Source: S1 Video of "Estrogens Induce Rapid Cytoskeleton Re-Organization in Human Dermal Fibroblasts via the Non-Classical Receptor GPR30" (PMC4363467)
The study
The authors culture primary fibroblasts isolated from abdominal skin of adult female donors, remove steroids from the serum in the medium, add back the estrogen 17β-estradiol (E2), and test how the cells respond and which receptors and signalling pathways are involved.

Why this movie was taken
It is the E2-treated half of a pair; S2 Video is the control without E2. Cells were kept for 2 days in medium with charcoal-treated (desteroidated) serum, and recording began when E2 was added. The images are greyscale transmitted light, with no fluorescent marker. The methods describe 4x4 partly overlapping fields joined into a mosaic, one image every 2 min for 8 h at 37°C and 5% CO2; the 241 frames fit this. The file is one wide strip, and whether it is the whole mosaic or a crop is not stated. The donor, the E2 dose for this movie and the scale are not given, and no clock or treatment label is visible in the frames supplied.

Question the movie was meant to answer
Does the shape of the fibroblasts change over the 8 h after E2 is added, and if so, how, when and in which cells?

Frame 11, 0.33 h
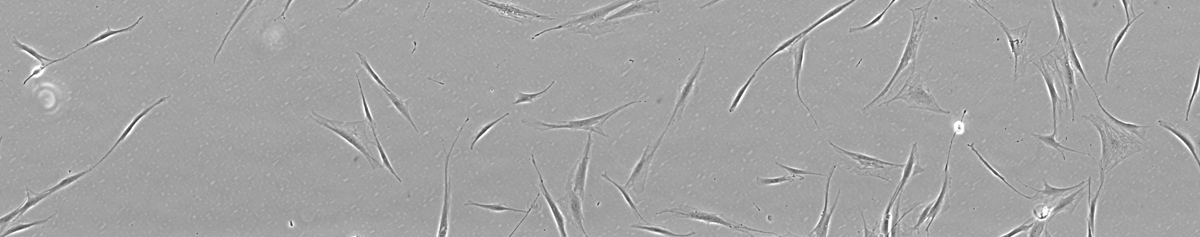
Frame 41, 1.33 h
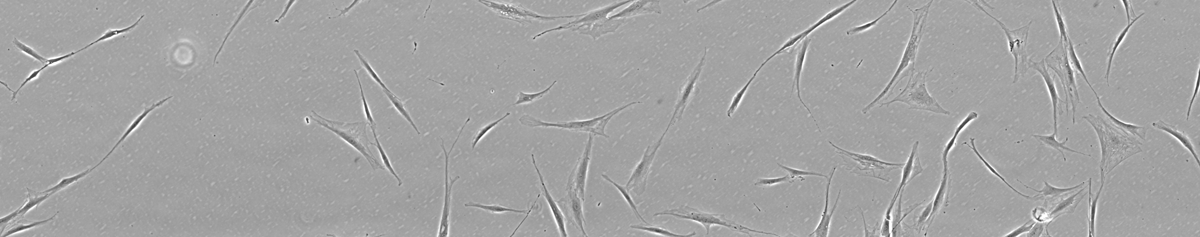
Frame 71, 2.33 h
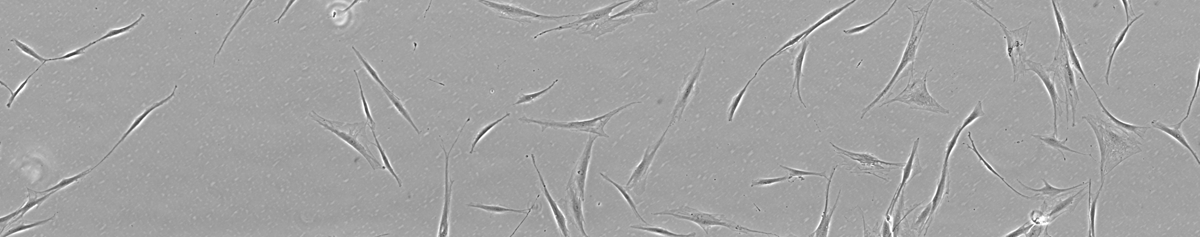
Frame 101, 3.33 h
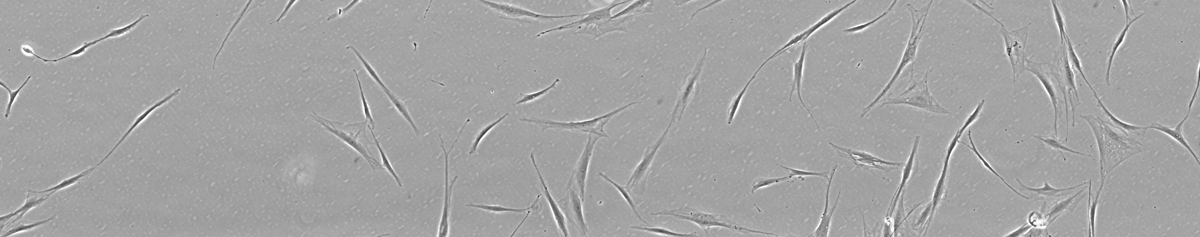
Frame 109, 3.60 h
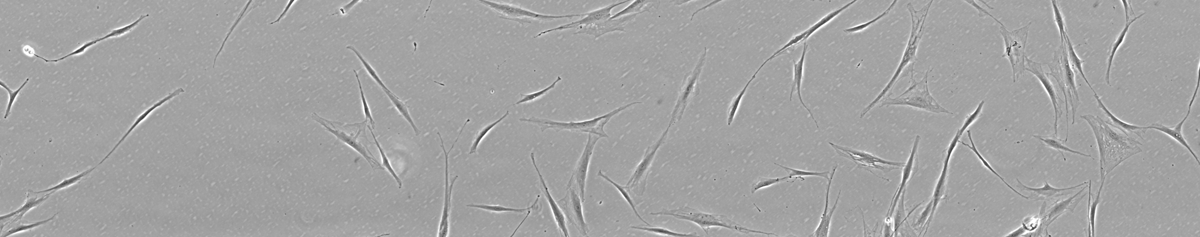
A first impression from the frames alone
All three original cells of one small chain divide, at nearly even spacing of about 3 h. Seen: the lower cell, the upper blade-like cell and the outer spindle of one touching group each round and split at about 0.67, 3.63 and 6.63 h. In the rest of the field, which holds many more fibroblasts, only two divisions are seen. Established: sister and cousin cells often have correlated cycle times. Inference: the chain may be a small clone divided one or two cycles earlier, and its spread of about 6 h is the spread within that clone. Local coupling by contact, tension or secreted factors, or better growth at low density, could also cluster divisions. The even spacing rests on three events and may be chance. This matters for the E2 question because clonally clustered mitoses are not independent and could distort a one-field comparison of shape.

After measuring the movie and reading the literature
Three linked skin cells divide within six hours
Three of three touching fibroblasts in a sparse corner each divided once within about six hours while two of about 65 other marked cells did, which would fit a small family of related cells, but family history was not filmed and five divisions are too few to rule out chance.

Two tests this claim needs cannot be run: nothing was filmed before frame 1, so kinship is unknown, and only a strip of each mosaic is supplied. The one repeat available, the control movie, is negative (0 of 1).

The observation itself holds. At the sparse left end, 3 of 3 touching spindle cells round up and divide once, against 2 of 65 other marked cells. The lower cell enters anaphase at frame 21 (0.67 h), the upper blade at frame 109 (3.60 h) and the outer spindle splits at about frames 199-203 (6.6-6.7 h). The last is least clear because its inner daughter flattens onto a neighbour. The two other divisions fall at 0.4 h and 6.9 h.

How unusual is the grouping? Shuffling the five dividers gives a trio this compact in about 2% of draws, a chain-linked trio in 7%, and as much nearest-neighbour pairing in 0.8%. Dropping edge cells, jittering positions or removing a fifth of the marked non-dividers barely changes this. Yet the field holds 100 equally compact trios, and I chose every test after seeing the pattern. The even spacing rests on two intervals. Clustering is suggestive only.

Crowding is part of the picture but not all of it: 3 of 15 sparse cells divide against 2 of 53 others (p=0.067), while density-matched shuffling still makes the trio unusual (p=0.008). Kinship is my preferred contributor, at slightly under even odds, because relatives are born side by side and tend to share timing. That is inference. The movie also warns against it: one of the lower cell's two daughters is off the chain by frame 93 and is touched by an outside cell from frame 40. So touching cells need not be relatives, and the outside cell means 'all of the chain' is limited by the crop. The three events fill six of the eight hours, which is not tight synchrony. Coupling by contact is untested. E2 is an unlikely trigger: one divider is already round at frame 1, and the authors find no effect on proliferation.

The paper describes no individual divisions. Its shape data pool 400 cells from four donors, so the worry about non-independent mitoses applies to judging this field by eye, not to the plotted result.

The suggested biology is established. Human stromal colonies show kin dividing together beyond an independent model, with contact judged unlikely; sister and cousin correlations occur elsewhere and are not explained by position. What remains is an anecdote from one field.

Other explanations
1. Chance picked out afterwards (about 35%). For: five events in one field, 100 equally compact trios to choose from, chain-trio p=0.073, 0 of 1 repeats. Against: compact-trio p about 0.02 and nearest-neighbour p about 0.008, stable to marking errors.
2. Low density favours division (about 12%). For: 3 of 15 sparse cells divide against 2 of 53 others (Fisher p=0.067); sparse end x<310, 3 of 10 against 2 of 58 (p=0.020). Against: 12 of 15 sparse cells do not divide; no division was detected in the linked chain just below; density-matched shuffling still gives p=0.008. Edge cells have undercounted neighbours.
3. Coupling by contact, tension or secreted factors (about 4%). For: the cells touch. Against: about 3 h gaps, neighbouring chain silent, and published work in other cells finds distance or contact unlikely to explain similar fate or timing. Untested here.
4. E2 as trigger: unlikely. (958,125) is round at f1, and the lower cell is retracting by 0.3 h; the paper reports no E2 effect on proliferation or cyclin D.
5. Artefact, or rounding without division: excluded for 2 of 3 by visible anaphase and very unlikely for the third.
6. A 3 h rhythm: no support beyond two intervals.

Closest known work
Nearest: PMC13473582 (passages opened): human bone marrow stromal, fibroblast-like colonies grown from single cells; divisions are more synchronised within a generation than an independent model allows, a video shows four synchronised cousins, and contact is called unlikely as the cause. Same: adherent fibroblast-like neighbours dividing within hours. Differs: lineage known there, unknown here. What is left as new is only an anecdote in dermal fibroblasts.
PMC6299096 (passages opened): colon cancer cells; cycle-time correlation 0.73 in sisters, 0.34 in cousins; distance does not explain shared fate under cisplatin.
PMC7018508 (passages opened): neuroblastoma and mouse ES cells; correlations to second cousins, not explained by spatial inhomogeneity.
PMC12271079 (abstract only): model of such correlations.

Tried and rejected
Template tracking of non-dividing cells, to ask whether the chain could have met by migration, gave net shifts of 0-10 px (drift about 2.7 px). It failed its positive control: it followed the detaching daughter for about 17 px, and frames show that daughter leaving the chain altogether. A darkest-pixel position also jumped between body and tip. Neither is used. The trio figure printed at the end of a check is miscalculated and not used. The blob measure misses mitoses outside the crop. The top-edge process near (335,0) was considered as a sixth division and not counted. The control was not permuted: one clear division is too few.

